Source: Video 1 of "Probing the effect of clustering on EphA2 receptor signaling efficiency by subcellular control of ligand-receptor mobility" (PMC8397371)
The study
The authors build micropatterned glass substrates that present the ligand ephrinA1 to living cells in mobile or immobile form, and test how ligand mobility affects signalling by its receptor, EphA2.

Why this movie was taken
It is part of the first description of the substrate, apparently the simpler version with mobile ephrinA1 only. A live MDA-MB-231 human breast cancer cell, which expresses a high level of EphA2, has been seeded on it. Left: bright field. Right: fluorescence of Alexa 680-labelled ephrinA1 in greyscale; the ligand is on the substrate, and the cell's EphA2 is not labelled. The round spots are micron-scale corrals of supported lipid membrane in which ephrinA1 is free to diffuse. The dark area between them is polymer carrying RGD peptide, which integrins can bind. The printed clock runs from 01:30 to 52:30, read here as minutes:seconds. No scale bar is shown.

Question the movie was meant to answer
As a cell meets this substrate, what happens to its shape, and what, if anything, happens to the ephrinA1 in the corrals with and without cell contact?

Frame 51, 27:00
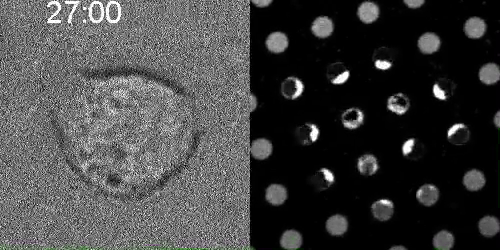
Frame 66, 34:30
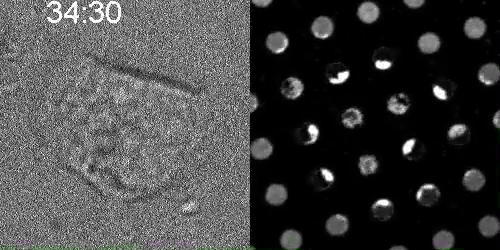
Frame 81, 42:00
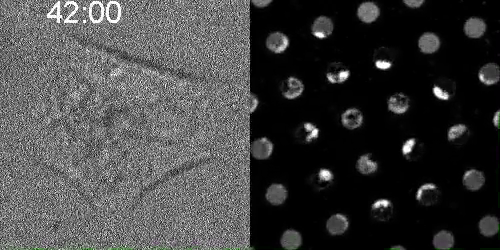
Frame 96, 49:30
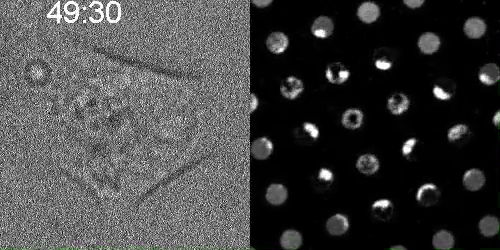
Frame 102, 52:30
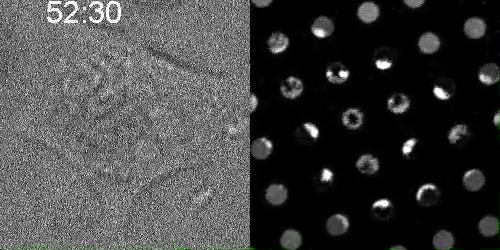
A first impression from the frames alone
A second front of ligand dispersal follows the capture front outward. Seen: the inner corral forms a crescent from about 18:00 and breaks into patches across its area by 30:00. The next corral out gains spots near 30:00, forms a crescent, then turns mottled after 45:00. Capture and redistribution therefore repeat in the same order, with a delay of roughly 12 to 16 minutes. Inference: there may be a local clock in the life of an EphA2 assembly, such as a change from retrograde pulling to protrusive actin, receptor inactivation or ligand release. With only two corrals, the shared delay could be chance or could simply follow lamella advance.

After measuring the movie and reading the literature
Ligand crescents loosen in some corrals, without clock
Under one spreading breast cancer cell, ligand gathered into a crescent in one small membrane patch later spread out again, but the next patch outward had only loosened slightly by the end, and 11 of 16 such patches kept their ligand on one side for longer than the proposed 12 to 16 minutes, so there is no fixed delay between capture and release.

A spreading MDA-MB-231 cell meets membrane corrals in which ephrinA1 can diffuse. When the margin reaches a corral, the ligand gathers into a crescent at one rim. The first reader saw such a crescent break up in an inner corral, saw the same order repeat one corral further out, and suggested a local clock.

What could not be tested comes first: position was not measured in a second cell, and actin or bound ligand was not measured in any. The cause is open.

The inner corral behaves as described. Capture begins at 19:30, the crescent peaks at 25:30, patches appear at 30:00, and asymmetry ends at 22% of its peak, with total ligand level with untouched corrals. The outer corral gives half the story: it is captured from 30:00 and its rim turns broader and patchy after 45:00, but it stays asymmetric and its far half stays depleted. The crescent-like frame at 45:00 appears out of sequence, and three bright-field frames are copies of earlier ones, so single-frame timing against the cell edge is unsafe.

All corrals together provide the test the reader asked for. Of 16 timed, 4 loosen within 9-15 min, 1 at 31.5 min and 11 not at all, including seven strong crescents lasting at least 27-51 min. Two captured at 18:00-19:30 loosen; another captured at 18:00 stays tight. In Video 2, 1 of 17 polarised corrals loosened. A fixed clock is not supported.

Place separates outcomes better in this cell. Against the paper's 50-min outline, 6 of 6 corrals losing asymmetry lie 35-61 px inside the margin, and 7 of 7 strong persistent crescents lie within 27 px of it, two of them just outside the drawn line (p=0.001). Against this, the outer corral is deep and has not dispersed; the gap between groups is 8 px on a hand-drawn line; deep corrals were mostly contacted earlier; and one crescent near the margin briefly split and recompacted. A cell-wide change near 30 min could explain two corrals. Tension or actin flow near the edge is only inferred.

The paper already contains the core event: the enlarged corral in Fig. 1C is this inner corral, crescent then patches, and the text says clusters move and occasionally split. Nearest elsewhere, integrin beta6 clusters on fluid RGD membrane form and dissipate, and actin flow drives TCR clusters against barriers. What is left is a count against a clock and a one-cell pattern worth testing.

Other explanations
1. Intrinsic clock in the EphA2 assembly (reader's inference). For: 4 of 16 corrals fall 9-15 min after onset, including 11 and 18. Against: 11 of 16 do not fall, 1 waits 31.5 min, and Video 2 shows 1 of 17. About 5%. A clock with a very variable delay is not excluded.
2. A cell-wide event near 30-33 min as the sides thin into lamellae. For: 11 and 18, on opposite sides, loosen together at 30:00-33:00, while left and right dark borders thin and top and bottom edges persist. Against: 15 and 21 loosened at 10-15 min and 9 at 36 min. About 30%, overlapping with position.
3. Ligand loss, uptake or bleaching. Against: relative totals steady in 11 and 6. For: 18 ends at 0.85-0.9, so a small loss there is possible. Under 5% as the main cause.
4. Display or frame order. It explains the apparent return of corral 6 to a crescent at 45:00 and the bright-field jumps, not the smooth dispersal in 11, 18 and 9.
5. Freely diffusing ligand versus receptor-bound fragments. Patches lasting minutes, against FRAP mixing in about 2 s in bare corrals, favour bound fragments; inference, not tested.

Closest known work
Nearest: PMC8397371 (source, opened): the same corral going from crescent to patches, with splitting and movement stated. Left over: the persistence counts (11 of 16) and the margin-distance pattern in one cell.
PMC12407373 (opened): integrin beta6 on fluid RGD membrane forms clusters by 15 min and dissipates by 60 min. Same: assembly then dispersal on a fluid bilayer. Differs: the receptor leaves RGD clusters, weak kindlin2 binding, no corrals, no EphA2.
PMC2912367 (opened): actin retrograde flow drives TCR clusters inward until barriers trap them. Same: flow against barriers. Differs: T cells, chromium lines, first 10 min, no dispersal.
PMC12936205 (opened): outward actin waves move some TCR clusters toward the periphery. Differs: T cells, unpatterned bilayer.
PMC12563039 (opened): ligand depletion from micropatterned corrals by endocytosis. Differs: loss of ligand, whereas totals here are largely kept.
No clock or margin-distance rule for EphA2 crescents was found, in a search limited to open PMC titles and abstracts.

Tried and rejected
A shared delay (11 of 16 corrals outlast it); dispersal as mainly ligand loss; dispersal of corral 6; repetition in Video 2 (1 of 17). A direction test was unhelpful: crescents do not all point along the inward normal (cosine from -0.98 to 1.0), partly because 22 and 25 plot outside the drawn outline. Noise correlation for the 45:00 fluorescence frame was uninformative, because compression carries noise between neighbouring frames. Figure images could not be loaded into Python, so the outline was digitised by eye.

